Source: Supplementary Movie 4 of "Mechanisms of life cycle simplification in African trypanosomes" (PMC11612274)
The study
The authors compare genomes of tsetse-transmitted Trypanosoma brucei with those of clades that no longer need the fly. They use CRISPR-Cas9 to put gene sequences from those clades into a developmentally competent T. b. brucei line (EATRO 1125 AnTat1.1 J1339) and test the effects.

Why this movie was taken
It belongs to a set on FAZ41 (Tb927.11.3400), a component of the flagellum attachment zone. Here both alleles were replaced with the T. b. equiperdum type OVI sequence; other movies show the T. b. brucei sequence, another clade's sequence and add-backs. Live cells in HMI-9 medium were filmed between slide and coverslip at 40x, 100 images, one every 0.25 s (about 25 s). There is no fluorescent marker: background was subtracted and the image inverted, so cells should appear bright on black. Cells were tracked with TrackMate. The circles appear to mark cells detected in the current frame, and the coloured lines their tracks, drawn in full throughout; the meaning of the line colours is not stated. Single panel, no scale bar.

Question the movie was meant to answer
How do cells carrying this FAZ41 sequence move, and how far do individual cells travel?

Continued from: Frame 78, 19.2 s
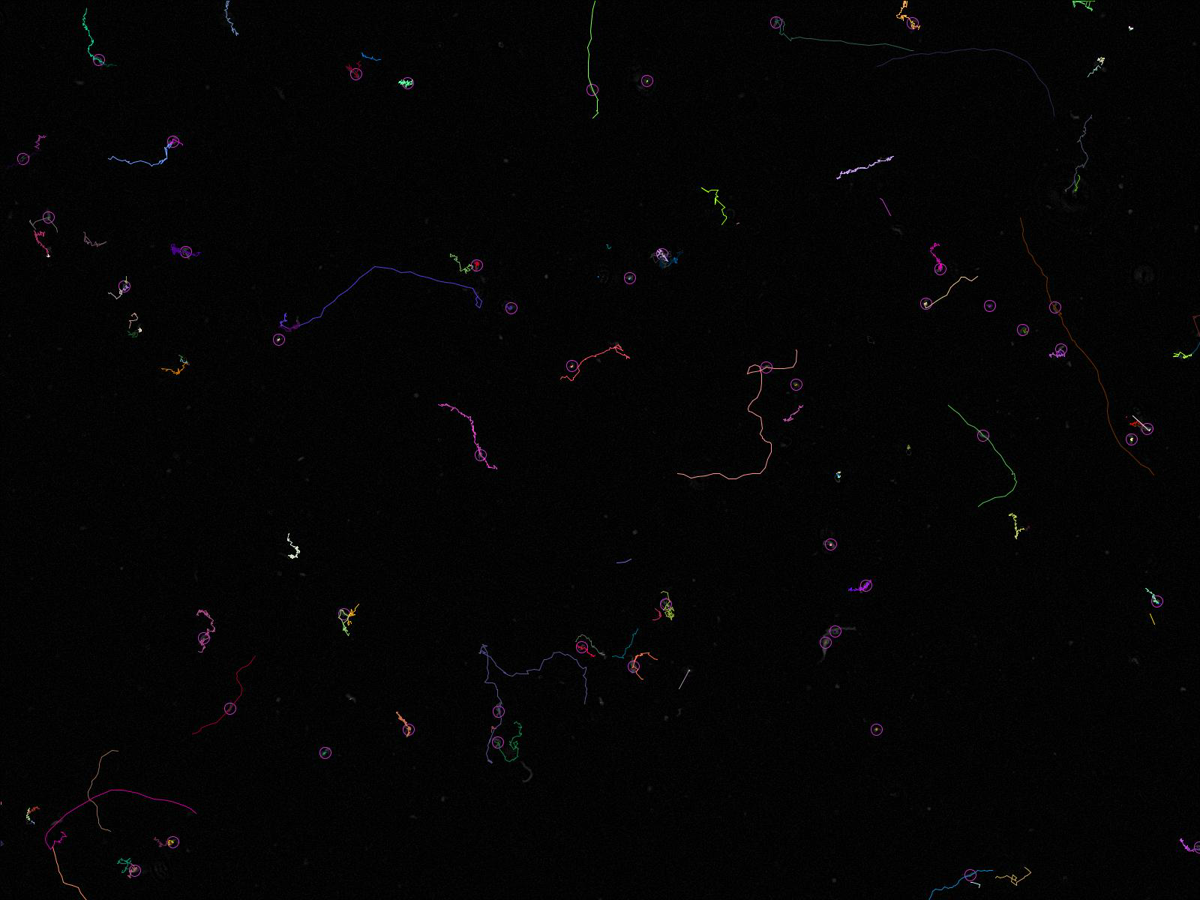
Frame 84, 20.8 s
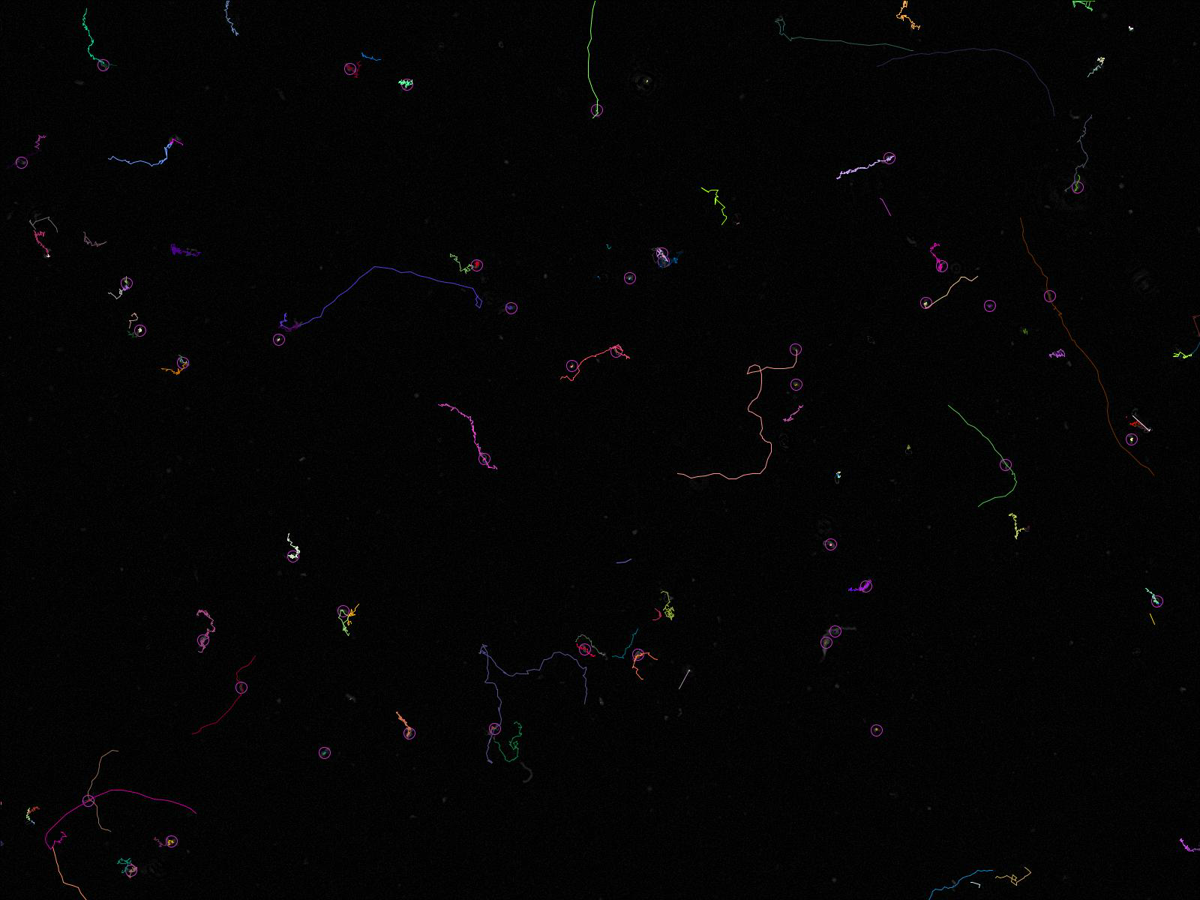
Reorientation and restart recur in individual trypanosomes. The looping cell advances until 20.0 s, then turns sharply near a fixed object. It moves off without a long pause, though its last step is short. A change in beat could steer it this way; deflection is less likely, because about a body length separates the two.

The swimmer near the right edge stays nearly fixed until about 20 s, then regains headway along its former course. Since it keeps its old heading, a lapse in net thrust fits better than tumbling, as in its earlier pause. The cell from the top edge now slows while keeping its heading, whereas the faint cell farther right of centre sustains its run.

The cell below the centre picks up slightly from its creep and, by about 20.5 s, meets another slow cell coming from its own tangled path. The cell near the lower-left corner now follows an arc despite missed detections; it had entered from the bottom edge and dwelt at the corner for about ten seconds, so even a long stall can end in a run. With the replaced FAZ41, cells can thus regain thrust with or without changing course, although the underlying waves remain unseen.

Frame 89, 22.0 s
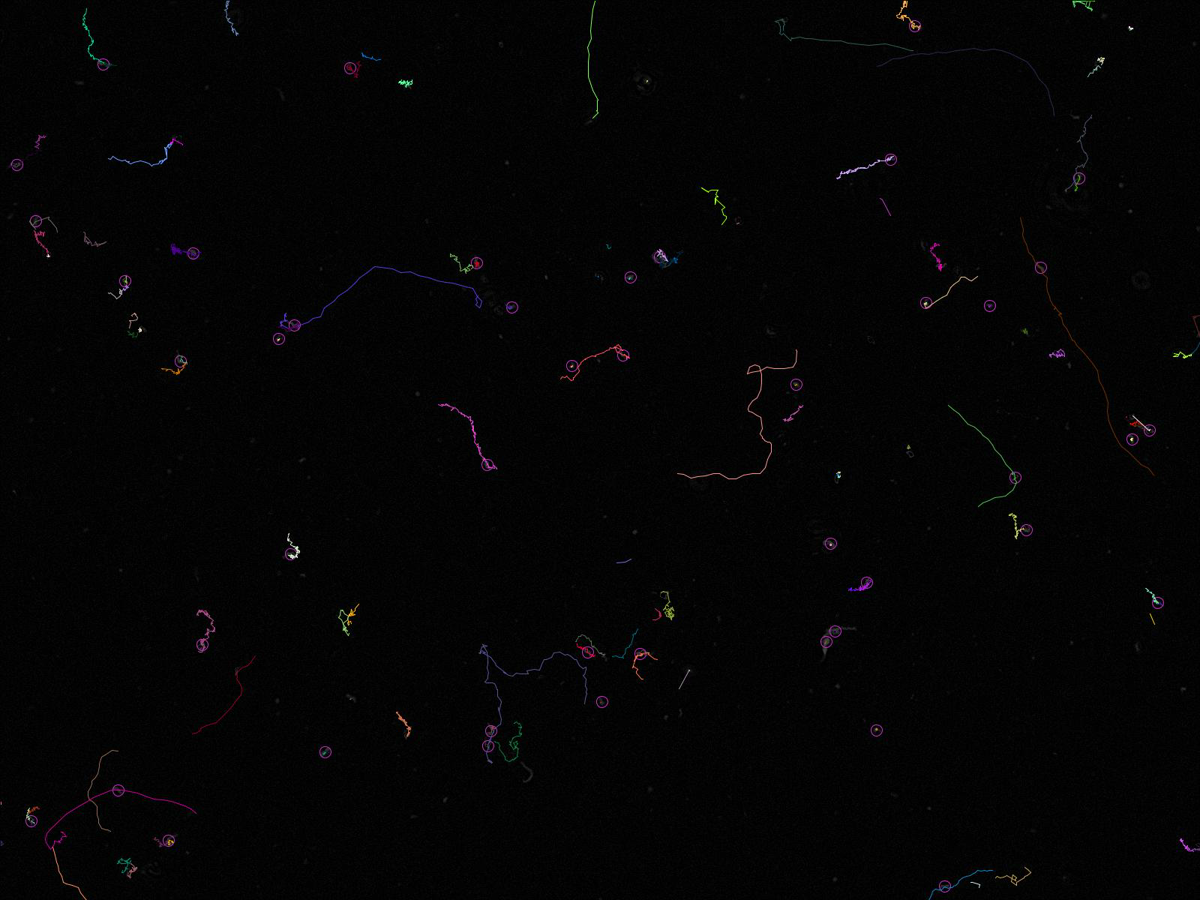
Sustained thrust is marked in two trypanosomes and continues unmarked in a third. The swimmer near the right edge advances at every step on its recovered heading, so its earlier pauses did not commit it to turning. The arc swimmer near the lower-left corner covers a similar distance and reappears farther along its curve after missed detections, so it kept swimming unseen. The looping cell's track ends after its short last step, but the cell turns again and swims on, slightly out of focus.

Others lose headway. The faint cell farther right of centre slows to short steps as it nears a sharp bend, the cell from the top edge barely advances, and the lower-left swimmer slows before dropping out. Mixed or reversed waves, glass contact or movement in depth could each do this.

Below the centre, two curled cells have met: one, apparently the original creeper, stays put, and the other moves on along a track that joins both. Near the bright, motionless object, a single-step jump exceeds any swimmer's pace; two separate curled cells are visible at its ends, so it is a mistaken link rather than a dart. Episodic propulsion thus remains the pattern with the replaced FAZ41.

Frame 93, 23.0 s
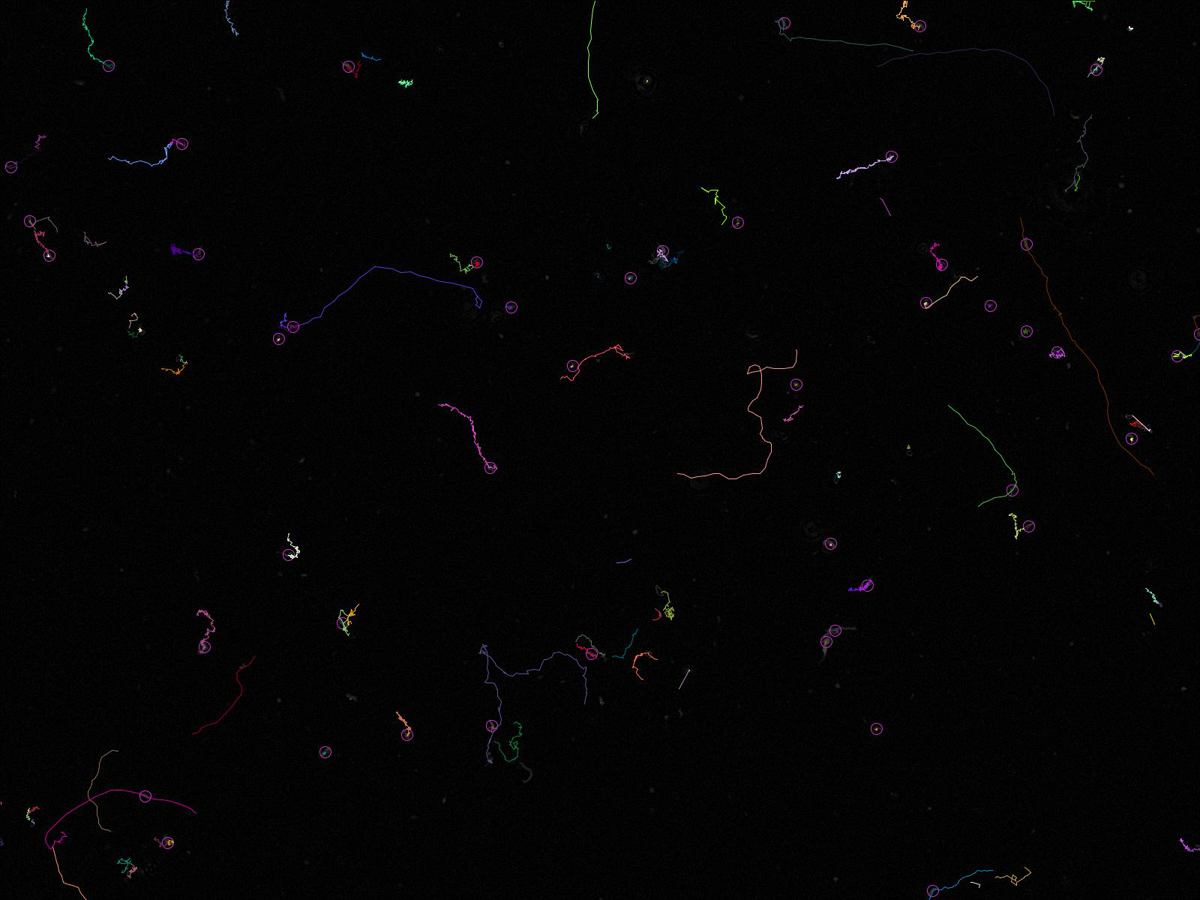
Sustained forward thrust remains in the same two tracked trypanosomes. The swimmer near the right edge and the arc swimmer near the lower-left corner advance at every step, at similar rates, in nearly opposite directions. The looping cell also still swims, unmarked, away from the end of its track. A further cell is regaining headway: the faint one farther right of centre, slowed at its sharp bend, turns the corner and takes longer steps toward 23.0 s. Turning before speeding up fits a brief phase of mixed or reversed waves giving way to tip-to-base beating, though release from drag at the glass is also possible.

The lower-left swimmer is detected again close to where it had slowed, and the cell near the top reappears about where it had been creeping, so neither had swum away. The cell from the top edge is no longer marked but has turned and inches sideways. Below the centre, one cell holds place, bending, while the other moves slowly along the path. With the replaced FAZ41, loss of thrust can thus still be reversible late in the recording.

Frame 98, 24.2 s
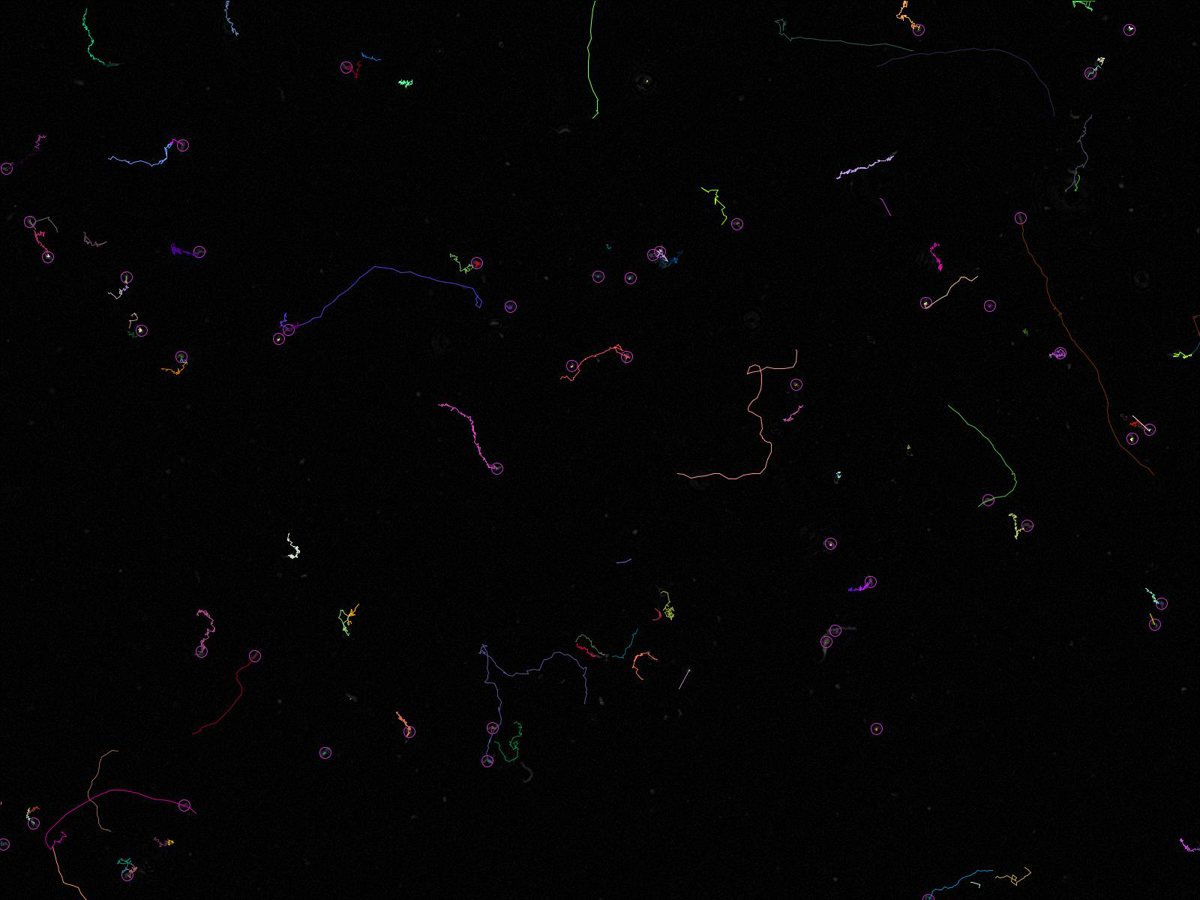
Restart is now clear in the faint trypanosome farther right of centre. Having turned its sharp bend, it advances at every step and by 24.2 s has covered nearly as much ground as the swimmer near the right edge, which keeps its steady pace and heading. Resumed tip-to-base beating would explain this acceleration, though release from the glass could too. The arc swimmer near the lower-left corner also continues along its curve, the lower-left swimmer regains close to its usual modest pace, and the cell from the top edge, unmarked, swims away sideways from the end of its track. At least five cells are propelling themselves on different headings.

Below the centre, two cells are marked together: one stays in place, and the other, which had crept onward, reaches the end of the path and makes almost no further advance. Most others remain confined.

Near the end of the recording, FAZ41-replaced cells can still recover directed swimming, and the markers alone understate how many do. Whether that is fewer than with the T. b. brucei sequence needs the companion movies.

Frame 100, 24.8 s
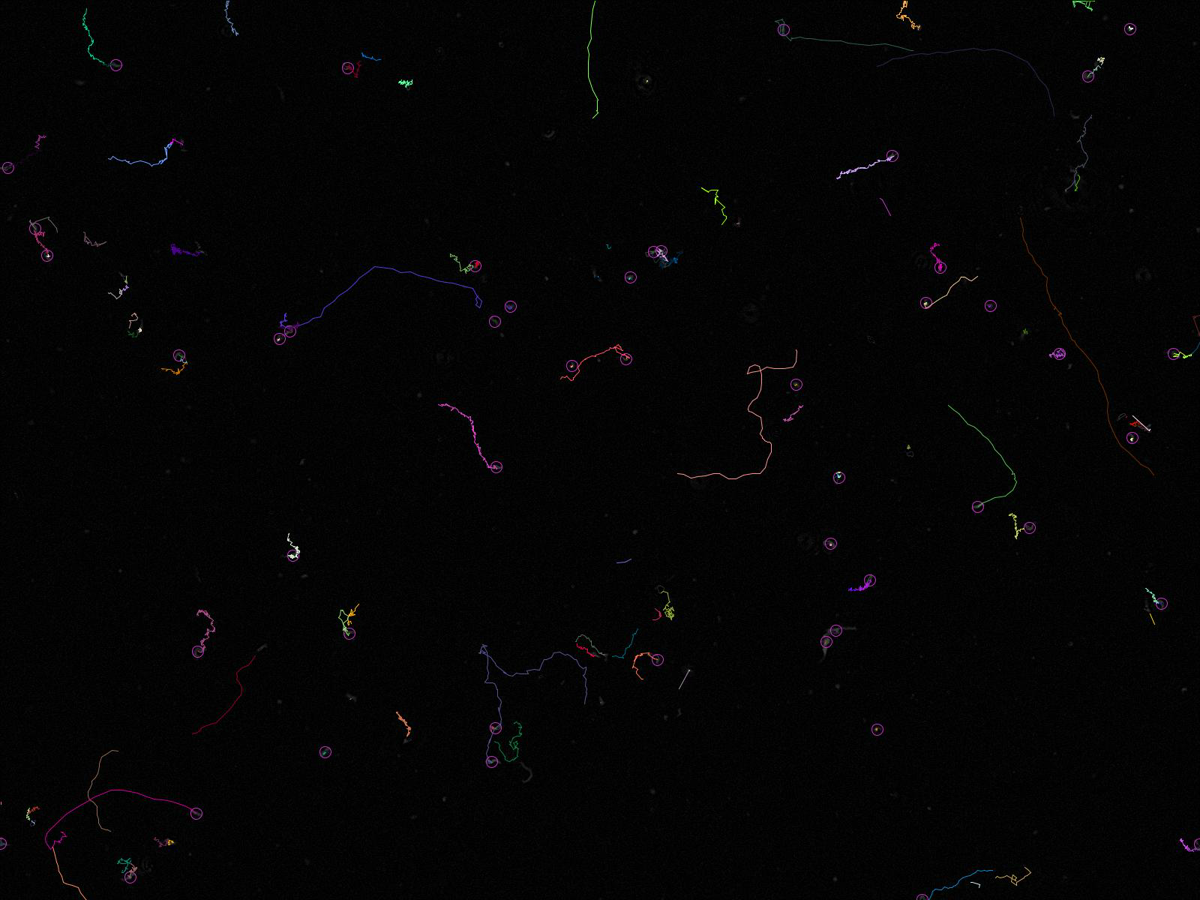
Directed swimming persists to the end of the recording. The faint trypanosome farther right of centre covers nearly equal distances in its last two steps, keeping the heading it took after its bend, so its restart has settled into an even run, as expected if tip-to-base waves now predominate. The arc swimmer near the lower-left corner also advances at both steps. The swimmer near the right edge drops out of detection after 24.2 s, but its body moves on just beyond its track and then blurs, so it left focus rather than stopped. The lower-left swimmer and the cell from the top edge are likewise visible, unmarked, beyond the ends of their tracks.

The two cells below the centre shift only within their wobble, and the cell near the top is still where it had been creeping.

Over 25 s, these FAZ41-replaced cells thus retain propulsion, steering and restart, but use them episodically, and many hardly travel. Because tracks break and beating is unseen, reduced motility due to this sequence can be judged only against the T. b. brucei and add-back movies.

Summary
Trypanosomes swim with a flagellum attached along the body. In T. brucei generally, tip-to-base waves drive a cell forward and base-to-tip waves reorient it. These cells, whose FAZ41 alleles both carry the OVI-type sequence, still propel themselves, but episodically. By 5.8 s several swam steadily, while many others wobbled and bent in place. The cell right of centre turned sharply at about 8 s, nearly stalled, then sped up again from about 15 s. The lower-left swimmer stalled at 8.5 s, folded and turned on the spot, and had left by about 14 s. The cell below the centre stalled from 11.0 to 14.5 s and left on a new heading. A cell near the lower-left corner dwelt there for ten seconds before running along an arc. The runner left of centre swam in past a cluster at about 9 s and stalled after a steep turn by 17.5 s. The swimmer near the right edge paused twice and resumed the same course until it blurred after 24.2 s. The upper-right swimmer left focus, slowed, and returned at about 16 s to run again. Alternating wave modes could explain this pattern, but glass contact could too, and beating was never resolved.

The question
The movie answers this partly. Cells carrying this FAZ41 sequence move very unequally. The longest tracks cover roughly a quarter of the field width along the path, in runs at two to three visible body lengths per second interrupted by pauses and turns. Many slower cells shift only a few percent of the field width. Without a scale bar, I cannot give distances in micrometres. Travel is underestimated, because several swimmers crossed focus and were recorded as separate tracks.

Comparison with the companion movies, one field each, suggests fewer runs rather than slower ones. Among tracks that moved, fast swimming filled under a tenth of tracked time here, about a quarter with the T. b. brucei sequence and about a fifth in the OVI add-back, while speed during runs was similar or slightly higher here. Cell density, depth and track breaks differ between fields, so this is suggestive only. Infrequent running is also normal in HMI-9: about a quarter of T. brucei swam persistently in another study (PMC3499580).

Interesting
Weak flow is present but cannot make the runs. Many small suspended specks drift the same way, mostly by about a body length over 25 s, whereas swimmers cover that in under a second on opposing headings. Slow cells show no clear common direction. I am fairly confident of this; tracking specks in every movie would allow flow to be subtracted.

Pauses end in two ways: the right-edge swimmer kept its heading, whereas the cells below the centre and at lower left changed course. Lapses in thrust and wave reversals may be separate behaviours. I am fairly sure of the paths but not the mechanism; high-speed imaging of flagellar waves, with and without the replacement, would test it.

About a third of the marked objects never move or change shape, and most are more compact than the swimmers. They are probably debris or dead cells, and counting them as trypanosomes would exaggerate immobility. Confined cells that keep bending are different: they are alive and beating, perhaps tumbling or held by the glass. My confidence is moderate; a viability dye and non-adhesive chambers would separate these.

